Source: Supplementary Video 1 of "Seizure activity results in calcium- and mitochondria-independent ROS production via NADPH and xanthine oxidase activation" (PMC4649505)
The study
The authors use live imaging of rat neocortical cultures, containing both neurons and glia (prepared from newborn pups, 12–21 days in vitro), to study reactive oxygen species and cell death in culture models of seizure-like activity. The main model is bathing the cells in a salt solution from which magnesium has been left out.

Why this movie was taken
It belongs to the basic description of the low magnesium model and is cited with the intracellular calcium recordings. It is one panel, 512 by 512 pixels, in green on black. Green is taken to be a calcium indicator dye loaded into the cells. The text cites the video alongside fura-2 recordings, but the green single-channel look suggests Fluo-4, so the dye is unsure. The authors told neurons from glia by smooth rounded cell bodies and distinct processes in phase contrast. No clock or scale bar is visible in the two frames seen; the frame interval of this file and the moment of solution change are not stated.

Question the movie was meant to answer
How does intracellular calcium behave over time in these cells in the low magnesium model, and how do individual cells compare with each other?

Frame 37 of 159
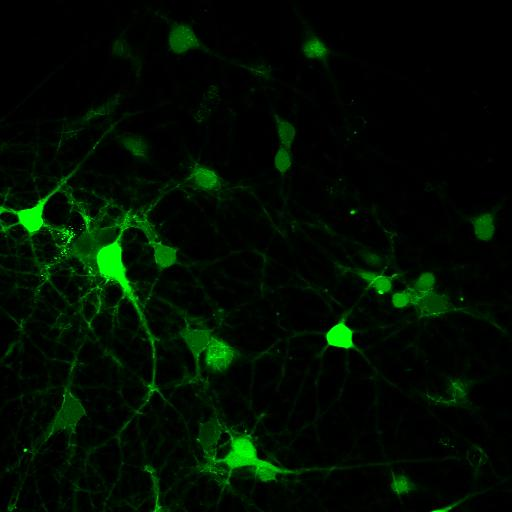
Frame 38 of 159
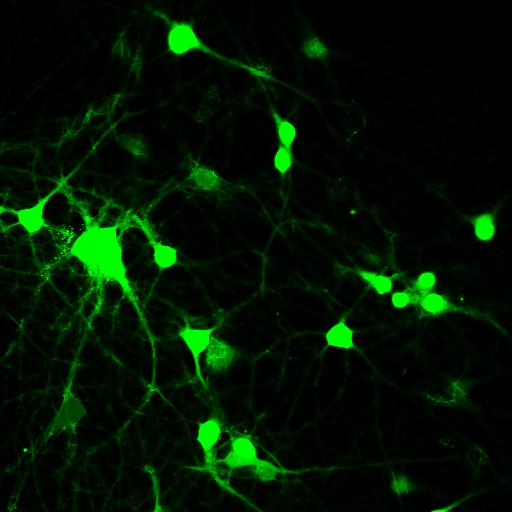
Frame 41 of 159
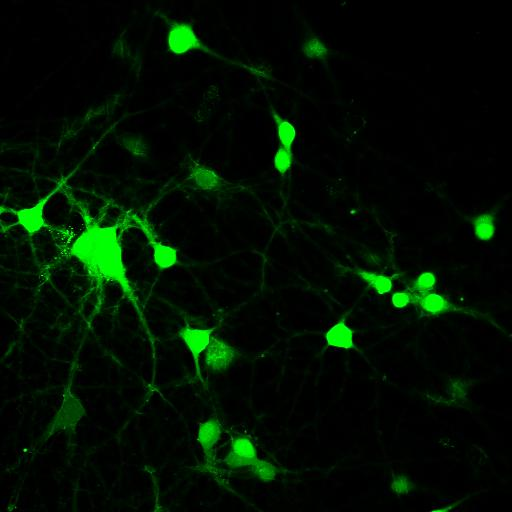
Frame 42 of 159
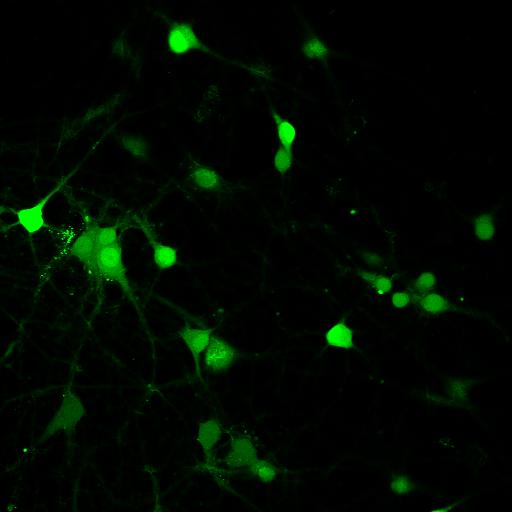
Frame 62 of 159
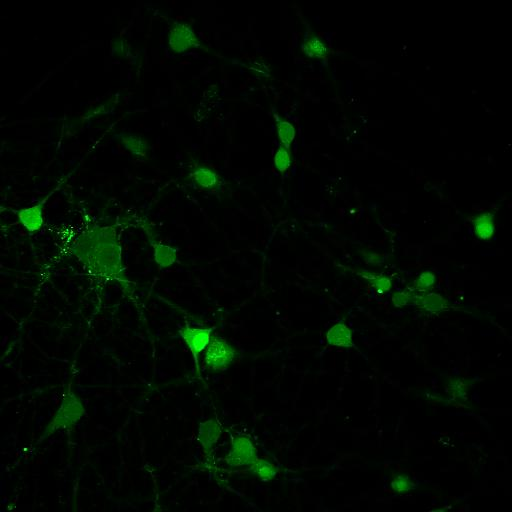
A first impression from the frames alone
Burst clusters start at near-regular intervals, while the number of volleys per cluster grows. Seen in frames and notes: the large discharges group into clusters beginning at about 37, 71, 109 and 150, so onset-to-onset gaps are about 34, 38 and 41 frames. The first cluster is short (37-41), the second runs to about 89 with several reloads, the third to about 132, and the fourth is cut off by the end of the movie. The summary's 'bursts become more frequent' therefore mixes two time scales: volleys within a cluster multiply, but cluster onsets do not speed up and may slow slightly. The quiet gap shortens as clusters lengthen. Inference: a slow process may set when a cluster can ignite (synaptic resource recovery, sodium-pump or potassium-driven after-hyperpolarization, energy state), and a separate one may set how long it reverberates (NMDA receptor drive, raised baseline calcium). Pacing from onset rather than from the end of the discharge would be unexpected for a simple 'exhaust then recover' model. With only three intervals, coincidence is possible.

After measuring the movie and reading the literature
Seizure-like calcium bursts cluster; regular pacing unproven
In one culture of rat brain cells kept without magnesium, shared calcium bursts bunched into long episodes, and all 21 measured cells had more bursts in the second episode than in the first, but the claimed even spacing of episode starts rests on three intervals and changes with how a start is defined.

The timing claim cannot be settled: one movie gives three intervals, nothing repeats it, and several measurements go against it. Counted cell by cell, 13 of 21 cells cross threshold in all four clusters, with median intervals 33, 35 and 45 and variation from 0.08 to 0.31. Consistent network rules give 35, 34, 45 or 26, 43, 39, not 34, 38, 41. The reader mixed criteria: 19 of 21 cells already rise at frame 105, before the peak at 109, and 15 of 21 at 144, before 150.

What is seen is clustering. After the image dims and distorts at frames 28-29, most likely the solution change (inference), the neurons discharge together: a short plateau at 36-43, trains at 71-92 and 105-135, and a fourth running when the movie ends. In five frames all 21 responding cells brighten at once. A non-responding body shows no step at the onsets, so the field did not simply brighten; duplicates and shift are excluded.

Volley number rises from a median of one to three in all 21 cells, then to five, but only 16 of 21 cells have more in the third cluster than the second, and only 12 of 21 stay active longer. Sparse sampling may merge volleys, so counts are lower bounds. Volleys also get smaller, but a non-responding body loses over half its brightness, so that decline is confounded.

Shuffling intervals gives equal regularity about 4% of the time and a spectral test gives P=0.037, both chosen after seeing the data. Recombining durations and gaps does not single out onset pacing, and intervals tend to lengthen with duration.

The plain reading is rising excitability after magnesium removal, with a slow after-effect of discharge setting quiet spells. No mechanism was tested: adaptation, ion load, pump, synaptic depletion and energy state all remain open. Partial volleys recruit 11-14 of 21 cells before the discharge at 71, which looks like build-up to threshold.

The source paper calls the oscillations synchronous and rhythmic without analysing clusters. Its Fig 2e plots multi-peaked clusters in another culture that shrink rather than grow, and Fig 1b is irregular; Fig 3 and Supplementary Figs 2-4 hold no calcium timing. The nearest paper, PMC3795681, described and modelled series of network bursts with quiet gaps in cortical cultures, near-periodic at high excitability; PMC6005638 modelled potassium and pump control of clustered discharges. What remains is a fresh example in one low-magnesium culture.

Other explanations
(1) A separate onset clock independent of cluster duration. For: onset CV 0.09-0.16 under two rules against gap CV 0.26-0.44; duration-gap r -0.87 and -0.99 (n=3). Against: CV 0.25 under the recruitment rule, per-cell CV up to 0.31, intervals growing with duration, observed pairing not the most even. About 6%.
(2) No pacing: chance spacing with a refractory time. For: three intervals, rule-dependent onsets, post hoc grouping. Against: about 4% in shuffles, 3% for a 14-frame refractory plus random wait. About 16%; it differs from the best account only in denying any slow build-up.
(3) Perfusion, focus or acquisition artefact. Against: no duplicates, small shift, a non-responding body that does not step at 71, 105 or 144. For: that body loses over half its brightness over the movie, so slow dimming or focus drift is real. Under 3% as cause of the clusters.
(4) Undersampling. If the stated 10 s interval applies, brief discharges merge and counts (especially 'one' in the first cluster) are lower bounds. This weakens the growth-in-volleys claim; not excluded.
(5) Simple exhaust-then-recover. A shorter gap after the longer second cluster argues against its plainest form; a changing drive rescues it. Not excluded.

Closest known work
Nearest: PMC3795681 (opened): cortical cultures under bicuculline; network spikes come in series separated by silent gaps of about 20-30 s; model with facilitation, depression and slow adaptation; strong excitability gives near-periodic series. Same: two time scales, series with quiet gaps. Differs: GABA block, electrical recording, seconds not minutes. Left as new here: only that, in one low-magnesium culture, the second cluster held more volleys than the first in 21 of 21 cells; onset pacing is not established.
PMC6005638 (opened): Epileptor-2; ictal discharges are clusters of short bursts, potassium accumulation starts and sodium pump ends them; period about 3 min. Same: clustered bursts and the slow processes proposed. Differs: model and slices.
PMC3770920 (opened): hyaluronidase-treated hippocampal cultures, superbursts and calcium superoscillations of 11-100 s; different trigger.
PMC1420316 (opened): cortical-culture superbursts with burst-free minutes between; successive bursts can shrink or grow. Not low magnesium.
PMC8167095 (opened): zero magnesium then recovery, about 3 bursts in 25 min; hippocampal, measured after removal.
PMC3885603 (opened): cortical cultures in 0.1 mM magnesium, oscillations more frequent and stable; no clusters in the passages read.
PMC5802926 (opened): long superbursts in hippocampal cultures. PMC4228277 (opened): zero-magnesium slice events; amplitude falls as tissue deteriorates.

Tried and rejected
Single onset list: rejected, onsets move with threshold and gap rule and between cells. Steady growth across clusters: rejected as general; third exceeds second in 16 of 21 cells by count and 12 of 21 by time. Steady fall in gap: not found (28, 13, 15). Falling volley amplitude as biology: not kept, since a non-responding body dims from 95 to 39. Interval shuffle and red-noise tests: P about 0.04, post hoc. Pairing test: does not single out onset pacing. First non-responder control with hand-placed boxes: mostly missed cells; replaced by segmented bodies, of which one is flat at onsets, five rise with volleys, one is lost after the solution change. Acquisition artefact: rejected as cause. Searches: no exact match for periodic cluster onsets in low magnesium cultures.

